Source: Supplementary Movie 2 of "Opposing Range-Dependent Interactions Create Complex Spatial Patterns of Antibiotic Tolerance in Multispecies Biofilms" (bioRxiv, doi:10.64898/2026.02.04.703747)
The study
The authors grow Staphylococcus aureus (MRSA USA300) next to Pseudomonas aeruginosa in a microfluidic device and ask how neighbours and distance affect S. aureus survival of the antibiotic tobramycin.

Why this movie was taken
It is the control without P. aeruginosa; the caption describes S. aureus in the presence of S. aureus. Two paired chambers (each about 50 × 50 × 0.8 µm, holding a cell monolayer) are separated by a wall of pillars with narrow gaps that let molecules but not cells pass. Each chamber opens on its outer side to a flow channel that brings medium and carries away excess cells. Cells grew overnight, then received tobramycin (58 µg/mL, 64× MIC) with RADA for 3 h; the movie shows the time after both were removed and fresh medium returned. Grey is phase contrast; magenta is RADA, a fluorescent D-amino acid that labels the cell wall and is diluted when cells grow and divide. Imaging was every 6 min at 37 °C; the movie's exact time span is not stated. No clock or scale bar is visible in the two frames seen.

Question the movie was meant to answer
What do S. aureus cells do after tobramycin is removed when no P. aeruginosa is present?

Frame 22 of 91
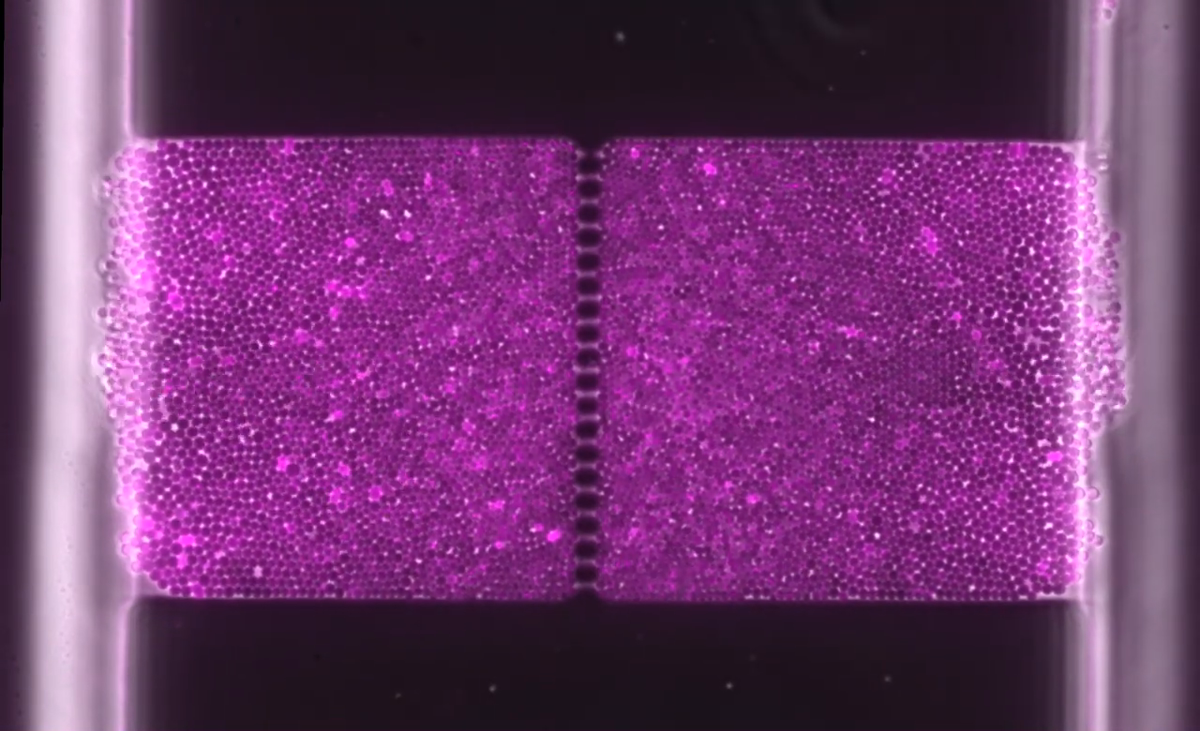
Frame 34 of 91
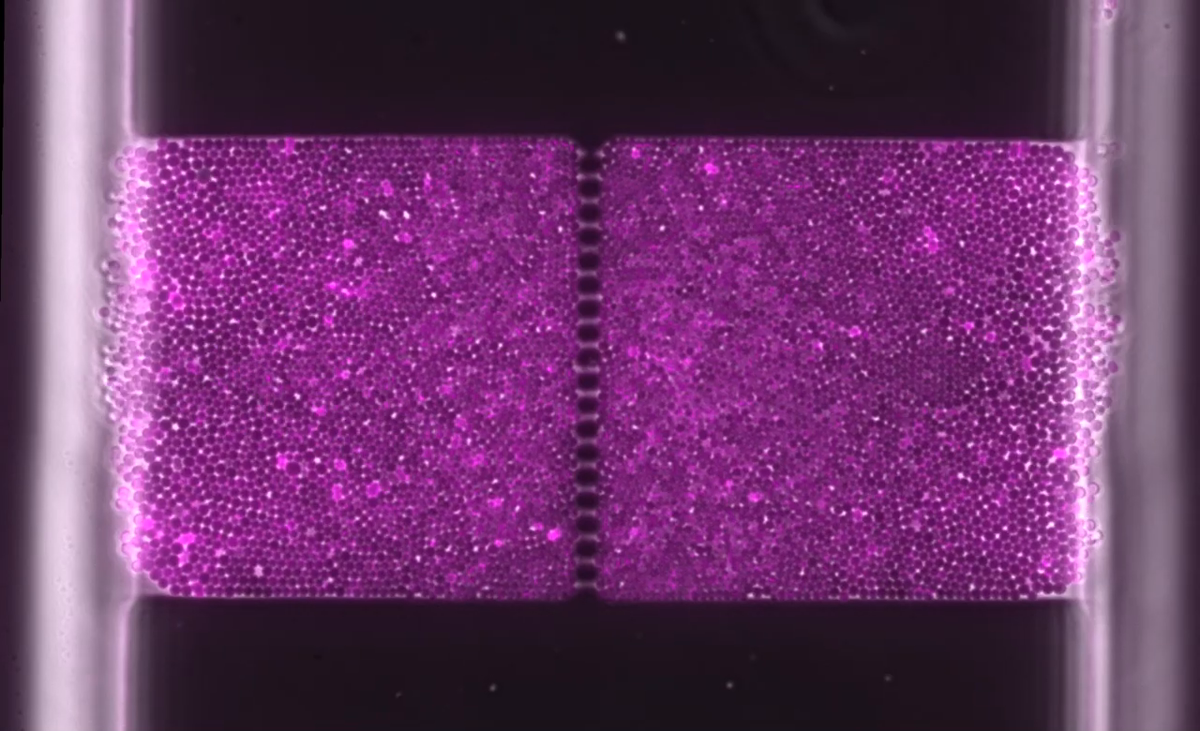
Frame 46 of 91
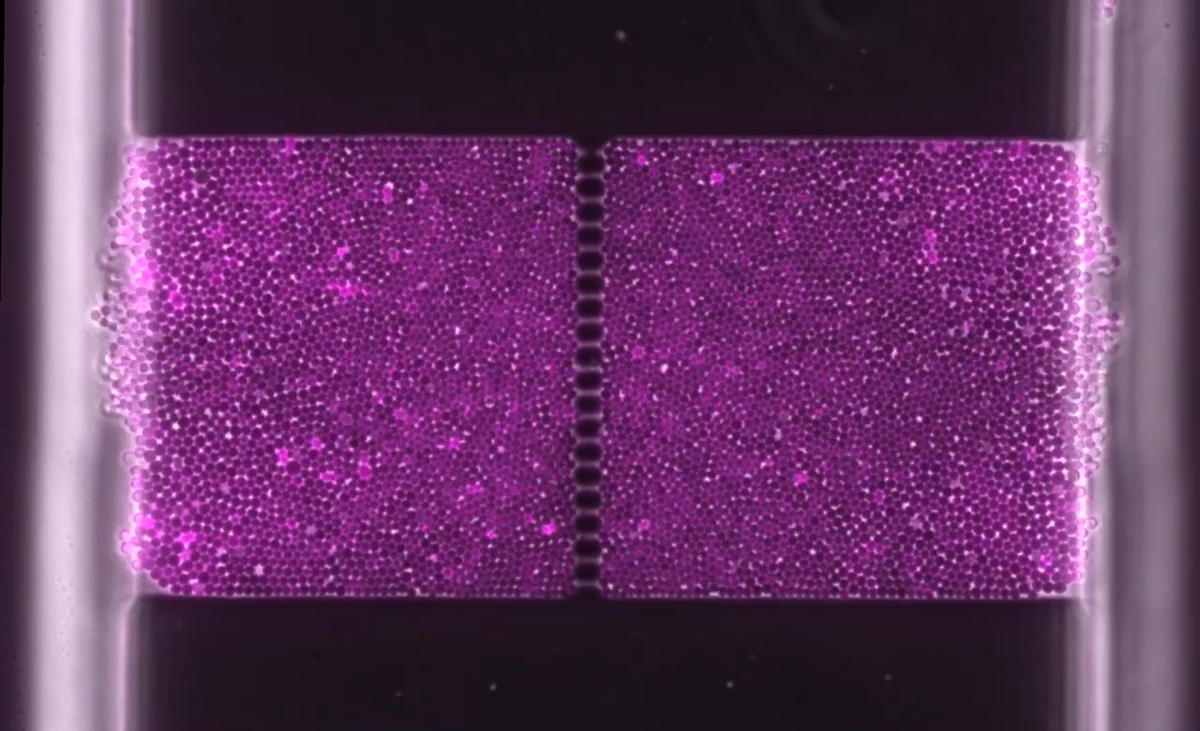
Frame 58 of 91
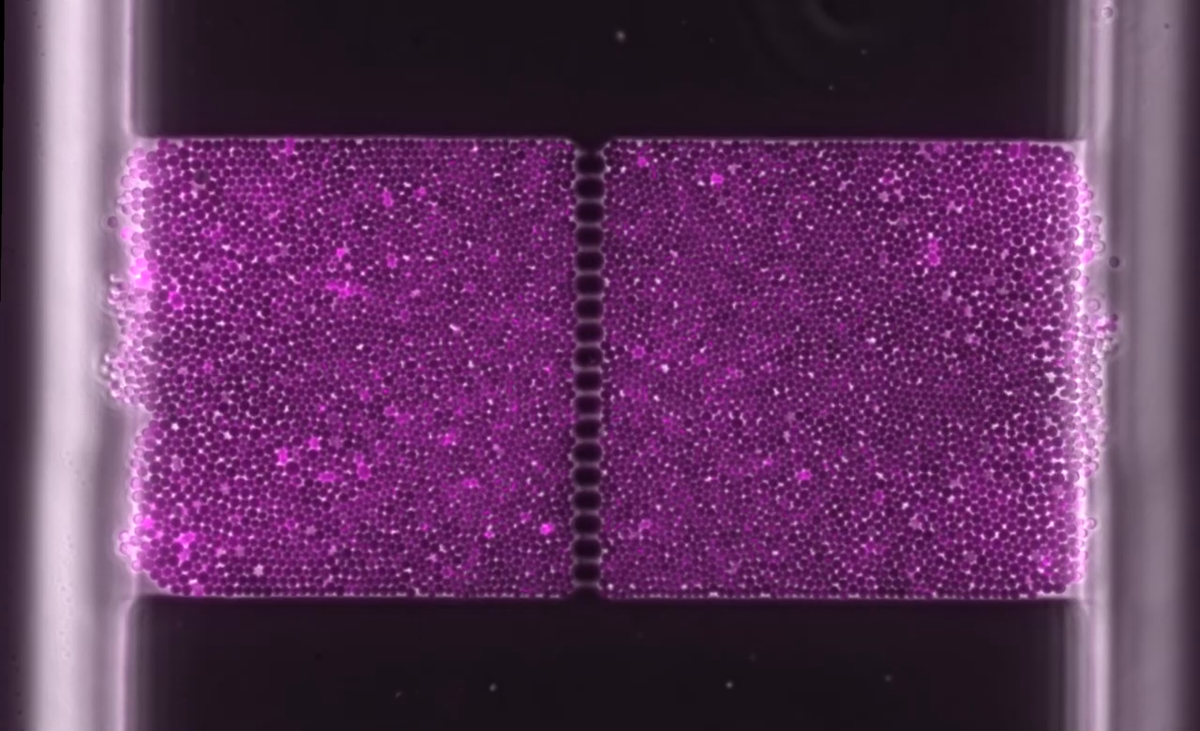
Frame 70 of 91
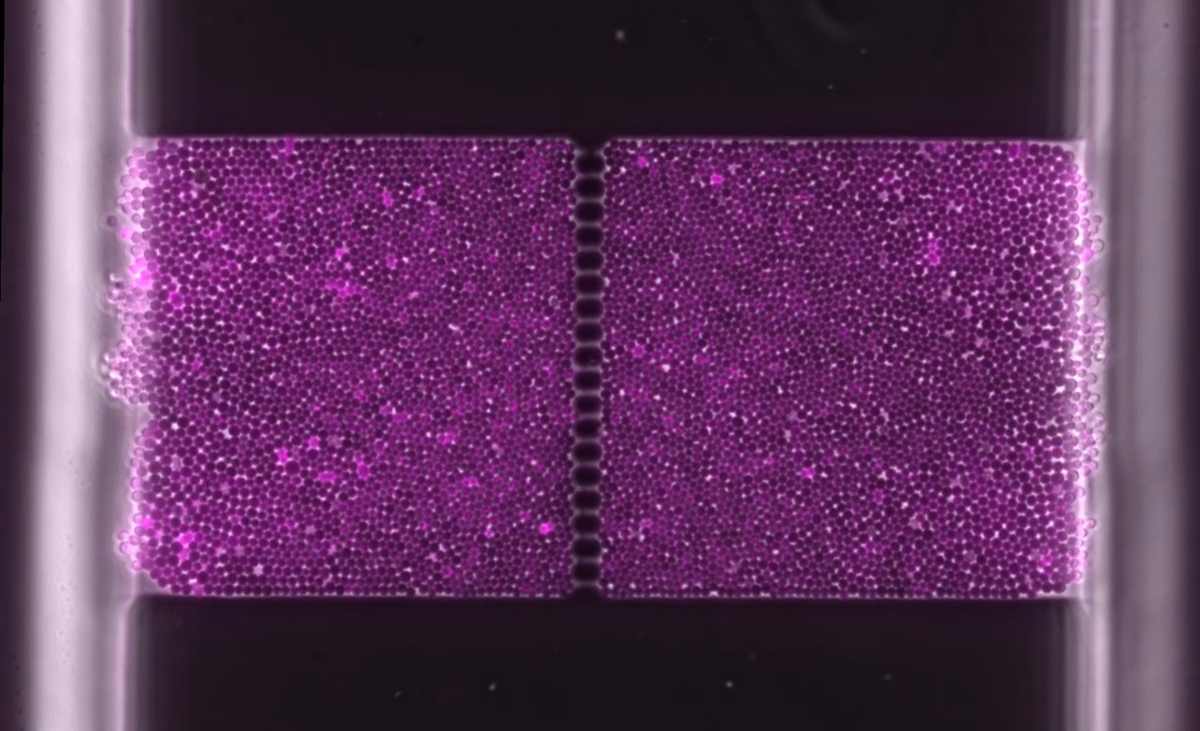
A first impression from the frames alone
The pillar wall changes appearance as both inner layers flatten, which suggests an elastic roof settling. Seen: between about frames 39 and 46 the blurred inner layer clears first in the right chamber and then in the left. Over the same frames the pillars come to look wider, rounder and more sharply outlined, and they stay that way to the end. The notes describe the cell movement but not the pillar change. Inference: growth pressure from the overnight culture may have bowed a soft roof upward, most strongly midway between the side walls, letting cells overlap near the pillars. As cells left, the roof could drop back. One mechanism would explain the mid-chamber outflow without growth, the jerky slips, the near-synchrony of two chambers that exchange no cells, and the sudden clearing. A focus shift is the main alternative for the pillar change, but it would not by itself move cells by several diameters. If true, cell-generated pressure deforms the device, and outflow is not a safe measure of growth.

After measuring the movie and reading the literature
Crowded, non-regrowing cells suddenly flatten beside pillars
In one pair of chambers where drug-treated bacteria show no visible regrowth, an over-packed layer next to the pillar wall suddenly slides outward and flattens, first on the right and then on the left, and the pillar faces sharpen in the same right-then-left order; whether the chamber roof settles was not measured.

The decisive test, chamber height, cannot be made from this movie. There is one event, in one pair of chambers, with no second S. aureus-only movie to compare. The cause is therefore open.

The movie is the control without Pseudomonas. The first reader saw blurred inner layers clear near frames 39-46 while the pillars sharpened, and proposed a soft roof dropping back.

The event is real. On the right, texture beside the pillars sharpens between frames 40 and 43 and RADA there drops 14%; the left follows mainly from frame 44 to 47. Tracking shows cells moving toward the midline and outward, several pixels per frame against a spacing of about 8 px, although the right chamber is mostly untrackable at the burst. Whole right-chamber RADA falls 11% in three frames. I read that as cells leaving; less out-of-focus light could contribute.

The pillars change side by side. Right faces sharpen first in 14 of 17 pillars (p 0.002), and left faces gain more afterwards in 12 of 17 (p 0.007); three or four faces per side never sharpen. Walls beside each inner zone follow the same order, while the brightest outside specks do not step. This excludes a global focus shift and argues against a pillar row re-seating in one move. I infer that cells touching each face alter its appearance. One result goes against that: pillar by pillar, sharpening does not scale with change in the neighbouring cells (rho -0.29 and 0.01). A roof tilting down on the right first would also fit the order.

For a roof: no regrowth is visible, so compression must have been stored; crowding is greatest at the shared wall; and the left chamber speeds up about fourfold as the right slips. Against: smaller slips in the two chambers are uncorrelated (rho 0.04, p 0.42), and haze reaches close to the side walls. Squeezed cells held by friction, or a flow pulse as trigger, remain possible.

No step of this size appears in the other two movies: robust z for pillar sharpness is 12.3 here, 3.2 and 4.8 there. Their left chambers are sparse, so they are not matched controls.

The text passages read and Figs 1-4, S3, S4, S7 and S8 do not report it. PDMS deformed by growing cells is an established pressure gauge in yeast (PMC11809470). What is left is modest: in this one control, outflow and an 11% drop in mean RADA occurred without visible regrowth. The paper scores dark clusters by per-cell RADA, which this does not undermine.

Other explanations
(1) Elastic roof settling. For: motion without visible regrowth; crowding strongest at the shared wall; left speed rises from 0.54 to 2.06 px/frame in the interval 40 to 41, when the right chamber slips, one coincidence only; chamber edges near the pillars shift inward about 1 px, though blur biases this. Against: the smaller slips of the two chambers are uncorrelated (frames 1-38, rho 0.04, p 0.42); haze reaches close to the side walls, where a roof would be pinned. A tilting roof that settles on the right first could also give side-by-side pillar timing, so the timing argues against one-step re-seating, not against every roof movement. About 35% that the roof matters; about 20% that pillar re-seating drives the pillar change. (2) Global focus shift: specks do not step and sides change at different frames; under 3%. The z-position of the specks is unknown. (3) Compressed cells held by friction in a fixed chamber, releasing by stick-slip: fits, but does not predict the shared onset; about 40%. (4) A channel flow or pressure pulse as trigger: fits the shared onset, no direct evidence; about 15%. (5) Cell shrinkage or lysis making room: could help the slow drift, not the sharp slip; about 15% as a contributor. These can act together and do not sum to 100%.

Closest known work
PMC11809470 (opened) is nearest: yeast filling PDMS chambers deform the walls, deformation is used to read growth-induced pressure, and chamber height rises with pressure. Same: growing cells deform PDMS. Left as new here: a sudden slip and flattening in a non-regrowing S. aureus layer, seen once; roof deformation here is not shown. PMC13170230 (opened): S. aureus squeezed in submicrometre glass channels at kPa pressures; same species, rigid device, no crowd. PMC4208374 (search summary only): E. coli colonies going from one layer to more under mechanical stress; the reverse direction, growing cells. Jamming and streaming in growing microbial populations is recalled from memory; searches did not find it.

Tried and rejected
Global focus change. Sideways pillar-wall shift of about 2.5 px from cross-correlation: fitted pillar centres do not move. Synchrony of small slips: first test spoiled by drift residue (control rho -0.74); corrected test found none. Whole-pixel tracking hid slow outer motion and was replaced. Step dating per face was noisy and was replaced by amplitude tests. A per-pillar link between face and adjacent cells was sought and not found. Cell spacing by spectrum is unreliable in hazy zones. Movie 1 RADA profile was not obtained (memory error).

